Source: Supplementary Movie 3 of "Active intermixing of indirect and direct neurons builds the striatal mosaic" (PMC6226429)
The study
The striatum contains two types of projection neuron, direct-pathway (dSPN) and indirect-pathway (iSPN). The authors study how the two types come to be positioned in the embryonic mouse striatum, using fluorescent reporter lines, conditional mutants and live imaging of brain slices.

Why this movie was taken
It is one of several recordings used to compare iSPN behaviour between control and mutant slices. It shows an acute coronal slice (cut at 350 µm) from an E15.5 Islet1Cre/+; Ebf1fl/-; Drd2-EGFP embryo. Islet1Cre removes the transcription factor Ebf1 from dSPN; Drd2-EGFP labels iSPN, shown here as bright cells on black. dSPN are not labelled. Two-photon imaging; each frame is a flattened stack of 100 planes 1 µm apart, one stack every 6 min, for 240 min (41 frames). Single panel, with no clock, scale bar or orientation label in the frames seen; the paper does not give the orientation of this field.

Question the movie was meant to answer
When dSPN lack Ebf1, do the GFP-labelled iSPN move within the slice, and if so in which directions and how fast?

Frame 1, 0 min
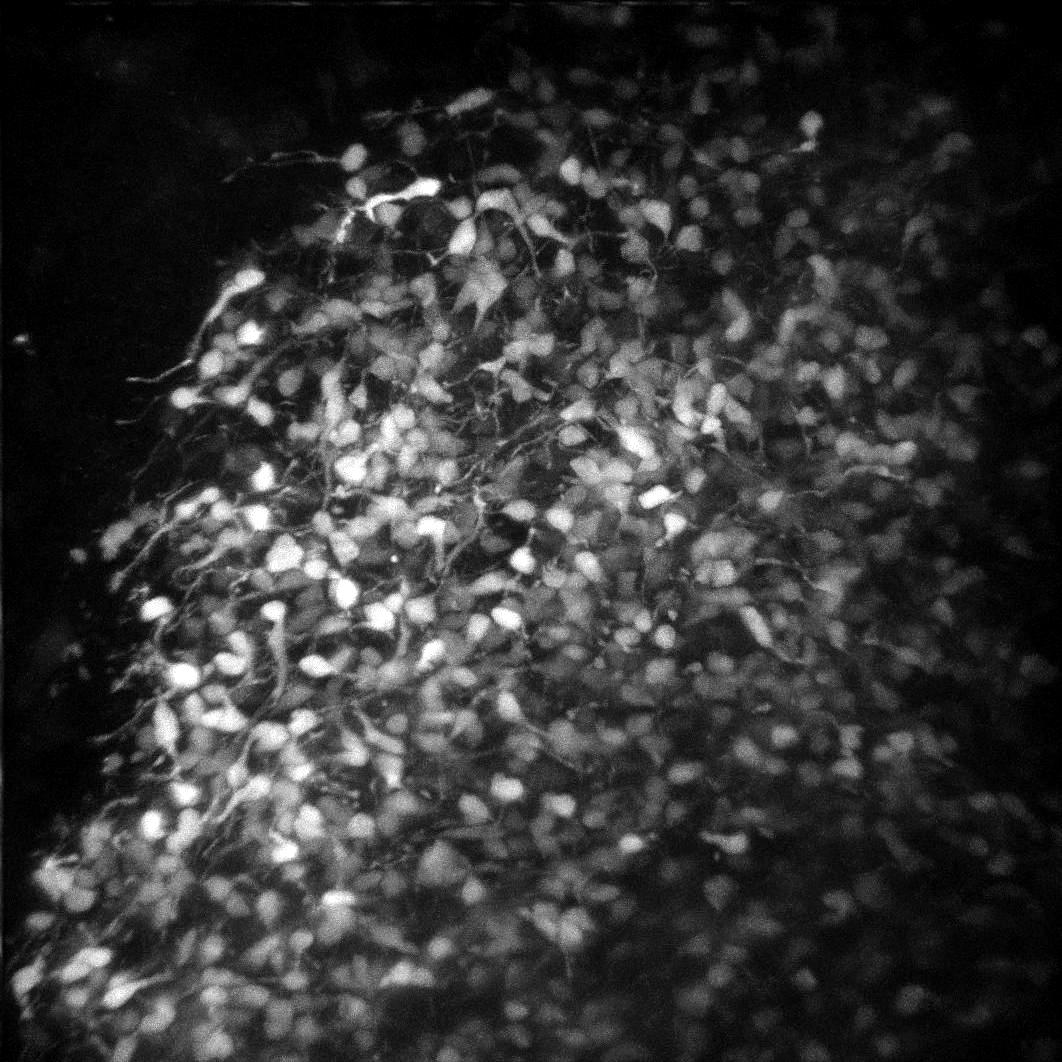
The striatum is being assembled from two intermingling sets of projection neurons, and only one, the iSPN, is visible here through Drd2-EGFP. Both types arise from progenitors of the lateral ganglionic eminence and migrate into the mantle, where they must end up mixed. A migrating neuron typically extends a leading process that samples adhesive and diffusible cues, then microtubules and actomyosin bring the nucleus forward in steps. The unlabelled dSPN are part of the terrain the iSPN cross. Islet1Cre removes their remaining functional Ebf1 allele, so altered iSPN behaviour would probably reflect changed neighbours or cues rather than a direct loss of Ebf1 in iSPN.

At the start, iSPN already form a crowded field that thins abruptly at one border. Many show compact, rounded somata, but others are elongated with a single thick, tapering process, the shape expected of a migrating neuron; a few have branched or several processes. These processes do not share one heading: some reach past the border, others run along it or into the mass, suggesting varied directions of exploration. A single frame cannot show that any soma is moving, and the flattened 100 µm depth makes cells look more tightly packed than they are.

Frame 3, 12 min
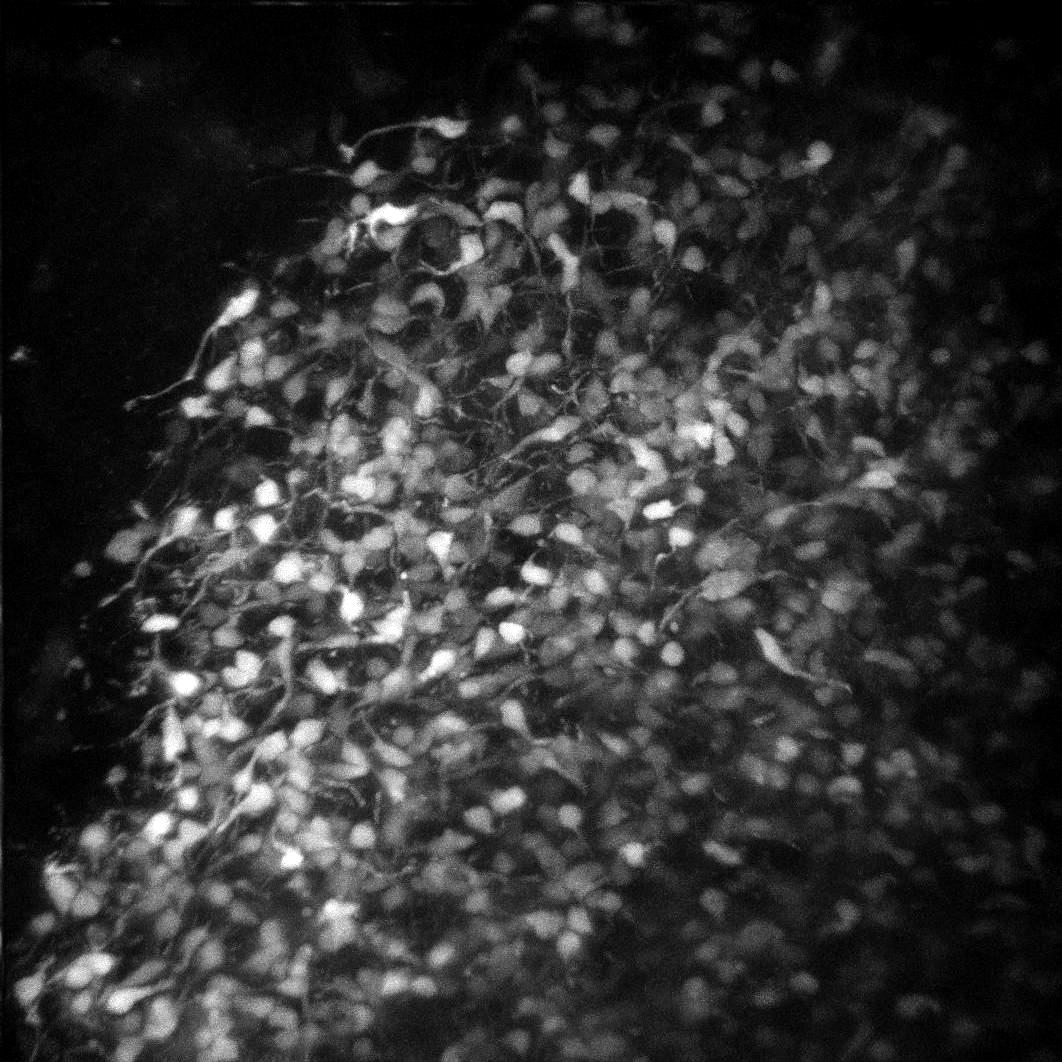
ISPN are actively moving despite the Ebf1-deficient dSPN around them, and the movement is individual rather than collective. Most somata share a small common shift, best read as slice drift, but some move beyond it. The brightest iSPN near the border draws its soma toward its branched process by roughly one soma length, mostly in the first 6 min and then more slowly, while the process in front shortens. That fits step-wise nucleokinesis, in which the nucleus is pulled or pushed into an anchored leading process, probably by microtubules and actomyosin, though one step cannot establish a rhythm.

Headings differ. The uppermost border iSPN glides about one soma length outward at a fairly even pace while its process lengthens ahead of it, and a neighbour along the edge advances more modestly behind its own long process. Deeper in the mass, another iSPN lengthens its process away from this border while its soma barely leaves the common drift, so exploration can precede translocation. Many rounded somata keep their relative positions, so they are either paused or settled.

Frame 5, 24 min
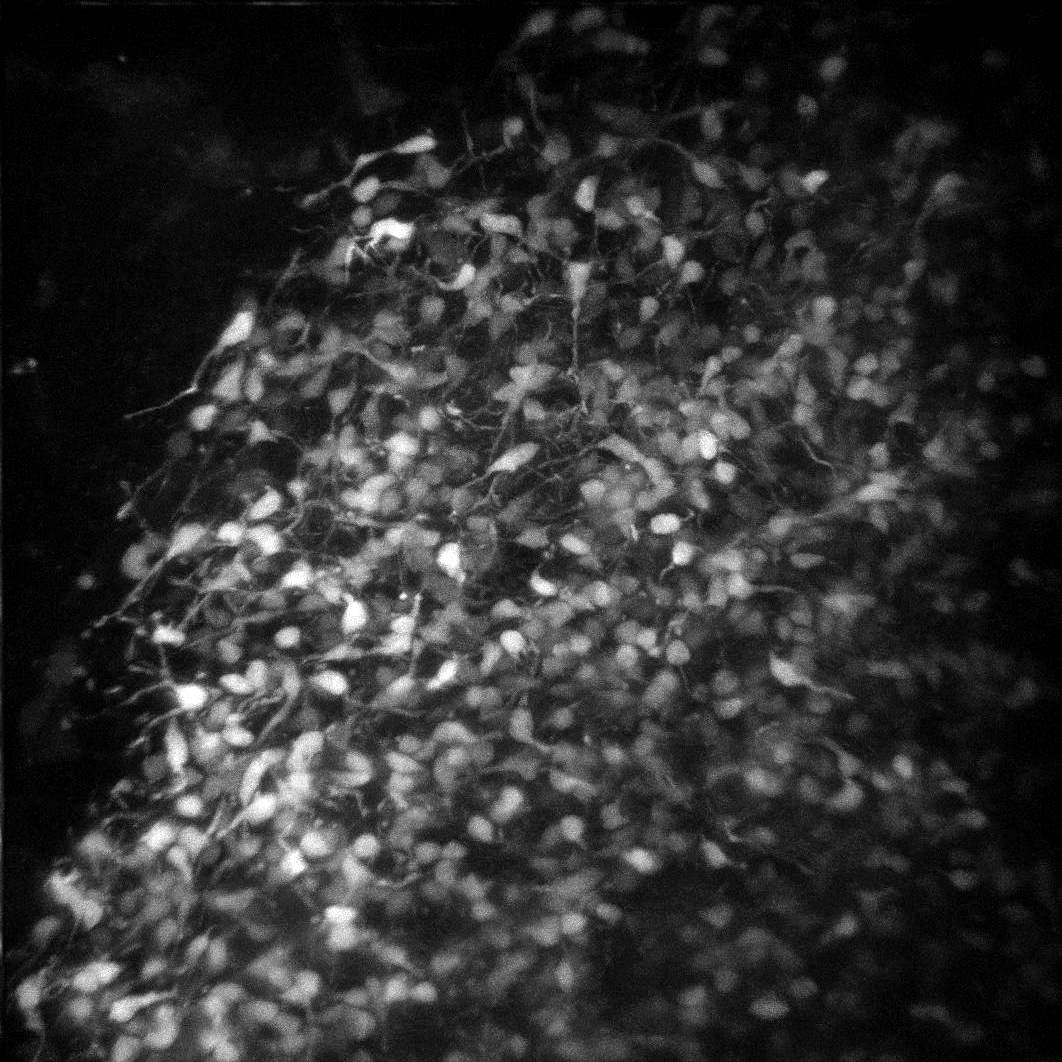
Individual iSPN continue to move in steps while their headings differ, so Ebf1-deficient surroundings still permit both exploration and soma translocation. The uppermost border iSPN shows the sequence best: its leading process reaches farther down the outer edge by 18 min, then its soma follows faster, gaining about one soma length beyond slice drift by 24 min. Process first, nucleus second fits a tip that gains a hold before cytoskeletal forces draw the soma forward.

Inside the mass, an iSPN with a long, forked process moves about a soma length toward this border, mostly by 18 min, then slows. Others head differently: the deeper cell whose process lengthened earlier now advances modestly behind it, and another, far from this border, draws its soma toward a nearly stationary process tip, heading away from it.

The brightest border iSPN now only drifts with the tissue, supporting a pause after its earlier step. Cells appearing or fading elsewhere may have shifted through the imaged depth.

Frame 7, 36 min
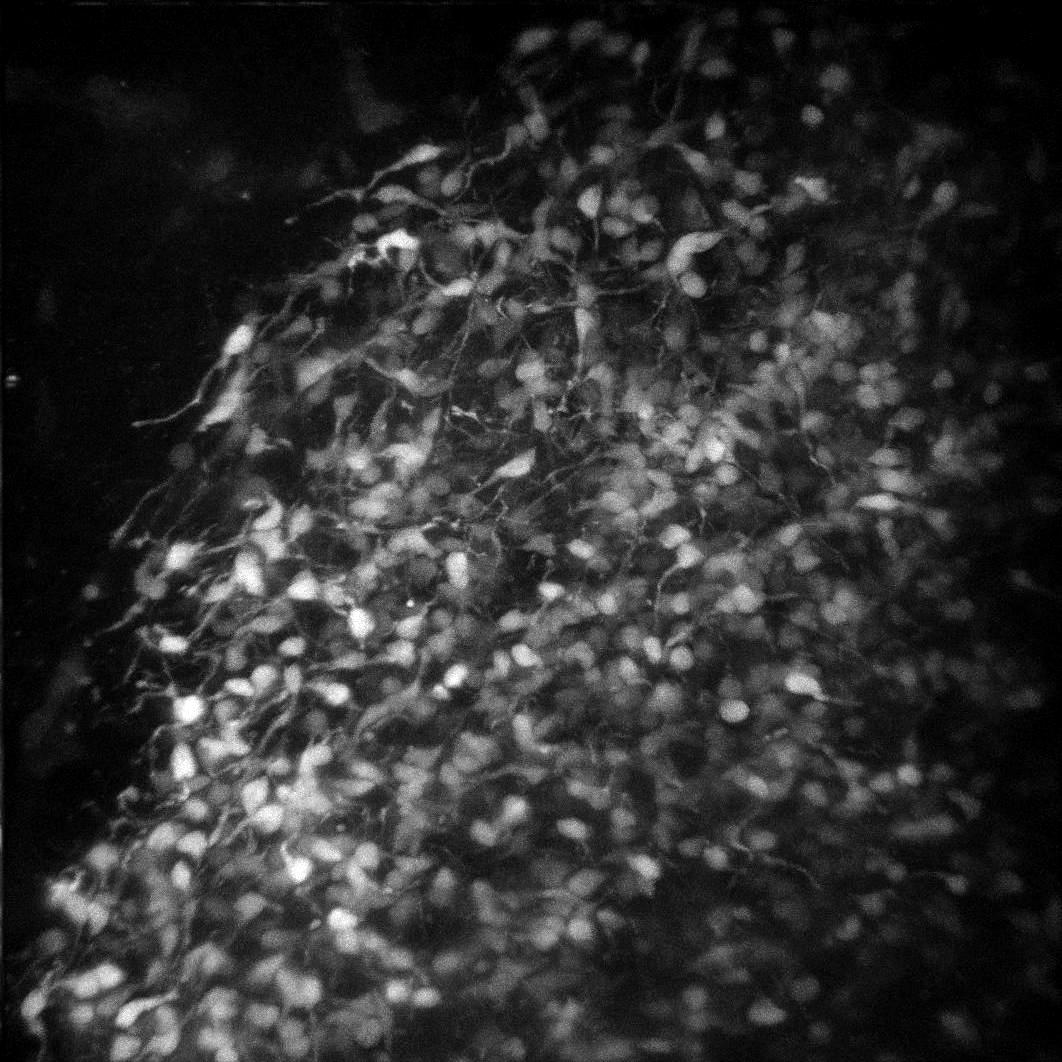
One border iSPN goes on probing after its soma has stopped, while other cells travel inward or sideways. The uppermost border iSPN now only drifts, yet its leading process grows farther down the outer edge by rather less than a soma length. This could open another cycle of extension, soma advance and pause, but a second soma step has not been seen.

Deeper in, an iSPN moves its soma almost a soma length away from the upper border along its straight process, at similar speed in both 6 min intervals, and the process ahead shortens. Another, in the upper part of the mass, sends a thick process away from the outer border by 30 min, and its soma bends and shifts into it by 36 min, leaving its rounded neighbour behind. It keeps a thinner process toward the border throughout, so it holds two opposite options at once. Such different headings argue against one dominant directional cue.

The brightest border iSPN and the fork-bearing cell move only with the slice, so both are probably paused.

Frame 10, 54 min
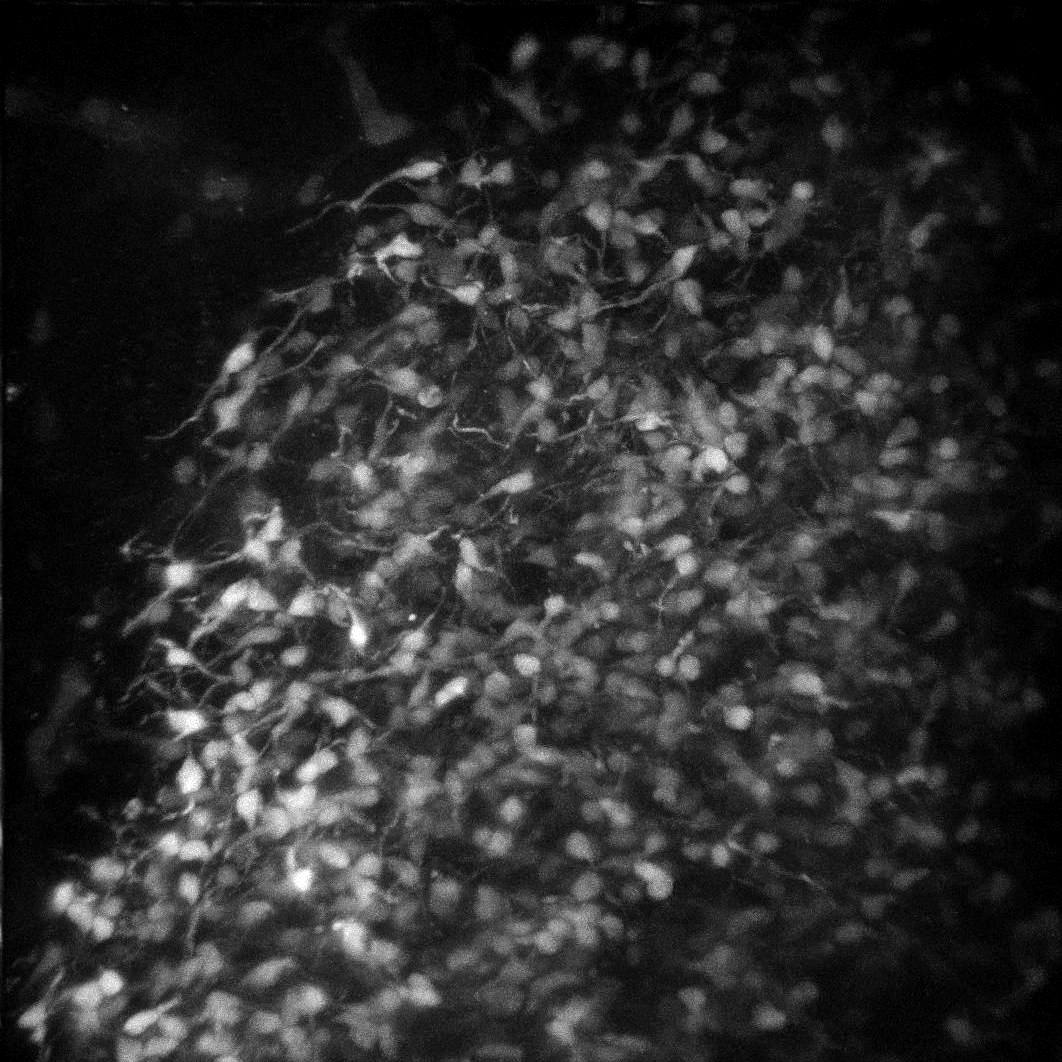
The iSPN spend much of this interval probing rather than travelling, and at least one shifts its balance between two processes. The upper-mass cell that bent away from the outer border does not keep going: its inward process shrinks, while the border-directed process it already carried, thin since at least 18 min, thickens into its main one by 54 min. Migrating cortical interneurons can turn round in this way, the trailing process becoming the leading one as the old leader retracts (PMC4396449). Here the soma has not yet moved toward the border, so only the processes have changed their balance.

Inside the lateral part of the mass, a bright rounded iSPN becomes tapered as its process thickens and branches, yet its soma only drifts, so exploration again precedes any translocation. Another near the border elongates and shifts about half a soma length outward into a curved process.

The uppermost border iSPN moves only with the slice, process tip included, so its second soma step is still unseen. The brightest border iSPN also stays paused.

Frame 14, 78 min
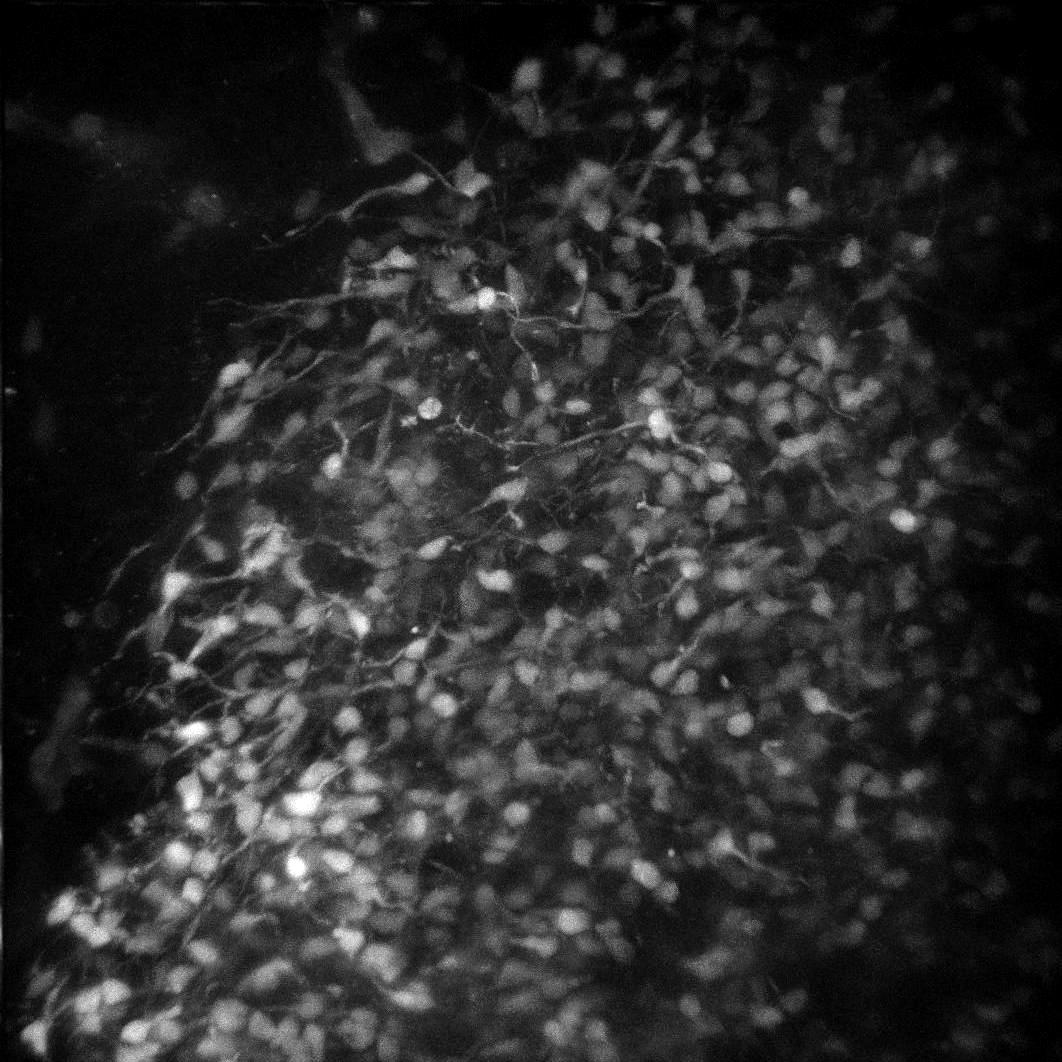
Several iSPN switch from probing to translocating, and their soma steps are brief. The bright lateral iSPN that earlier built a branched process while its soma only drifted now follows it: between 60 and 66 min the soma stretches upward against slice drift, ending nearly a soma length nearer the branches, then stops. Another bright iSPN deeper along the border elongates by 66 min, is displaced by a similar amount by 72 min, and loses most of its visible process. Both fit nucleokinesis into an already anchored process, probably driven by actomyosin and microtubules.

Headings still differ. A mid-mass iSPN moves almost a soma length away from the border, mainly from 66 to 72 min, behind an inward process. An elongated neighbour rounds up instead, perhaps pausing.

The upper-mass cell stretches its border-directed process to roughly seven soma lengths, apparently unbroken by 66 to 72 min, but its soma has not followed, so even a very long process does not commit the cell to move. The uppermost border iSPN extends its tip again without a clear second soma step. A rounded iSPN brightening nearby may simply have entered the imaged depth.

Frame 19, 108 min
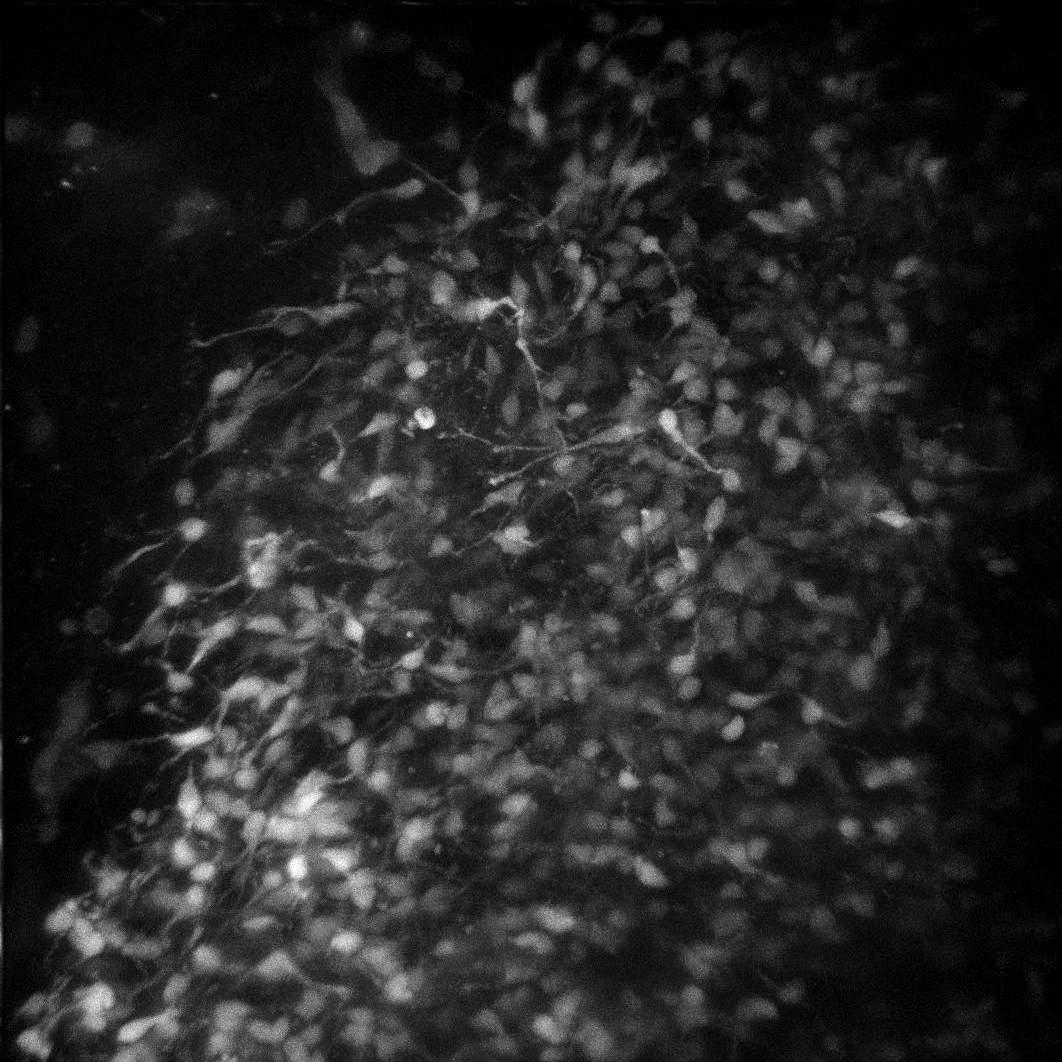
The iSPN mostly remodel their processes in this interval, with only a few somata moving. The largest change is a withdrawal. The very long border-directed process of the upper-mass cell breaks up from 84 to 90 min, is a short stub by 102 min and is almost gone by 108 min, without its soma ever following. The soma and stub stay in view, so retraction is likelier than loss of focus. Migrating cortical interneurons likewise extend and retract leading branches while sampling cues (PMC7642122).

Near the far end of that process, a bright iSPN with a hooked process thickens the branch pointing deeper into the mass, which forks by 90 min and keeps lengthening to 108 min. Its soma becomes irregular but only drifts, so this looks like preparation for translocation. The sideways branch that fades beside it lies along the withdrawn process, so it was probably the neighbour's rather than a rejected branch.

The brightest mid-mass iSPN, with long processes in opposite directions, resolves after 90 min into probably two cells. A dimmer soma slides toward the border along the long branched process, while the brighter one keeps the inward process. Nearby, an iSPN seems to shift its soma about one length into a thickened side process between 84 and 96 min. The uppermost border iSPN still shows no second soma step.

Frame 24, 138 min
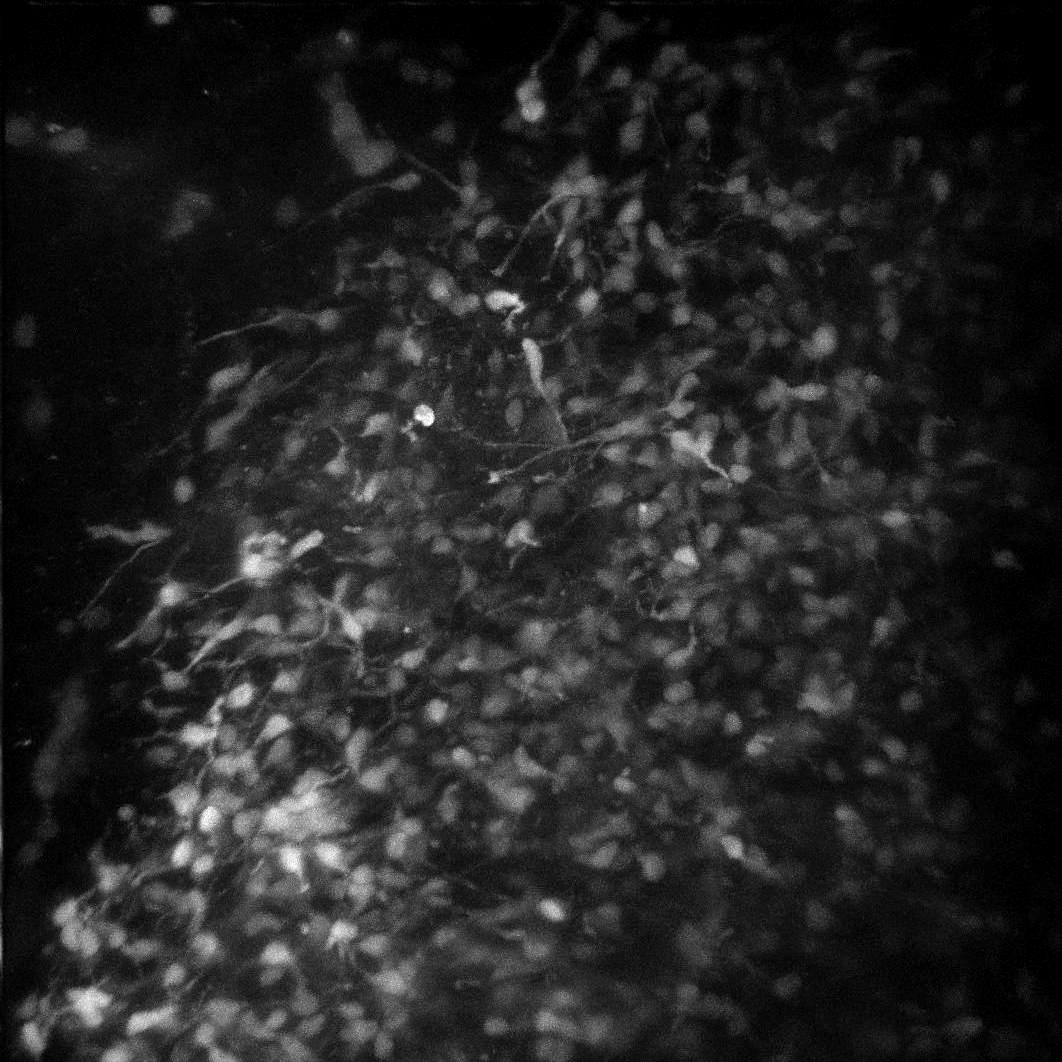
Some iSPN now convert prepared processes into soma movement, while neighbours remain anchored or probe. In the upper mass, a soma-like swelling rounds the bend of the hooked process into its deeper branch by 114 min, advances to 120 min, then slows. It separates from the bright body behind and stretches forward again by 138 min, while the junction ahead barely moves. This stop-start advance fits repeated nucleokinesis through an adhered process. The body left behind suggests that I had merged two iSPN, although shed trailing cytoplasm is possible.

The brighter mid-mass iSPN also moves about one soma length inward, mostly after 120 min, toward a nearly stationary tip. Its dimmer, border-directed neighbour keeps its branched process but barely advances. These opposite headings persist without a shared direction of travel.

Higher up, another iSPN shows a long, curved process by 126 min, probably renewed probing. The uppermost border iSPN still has not taken a second soma step.

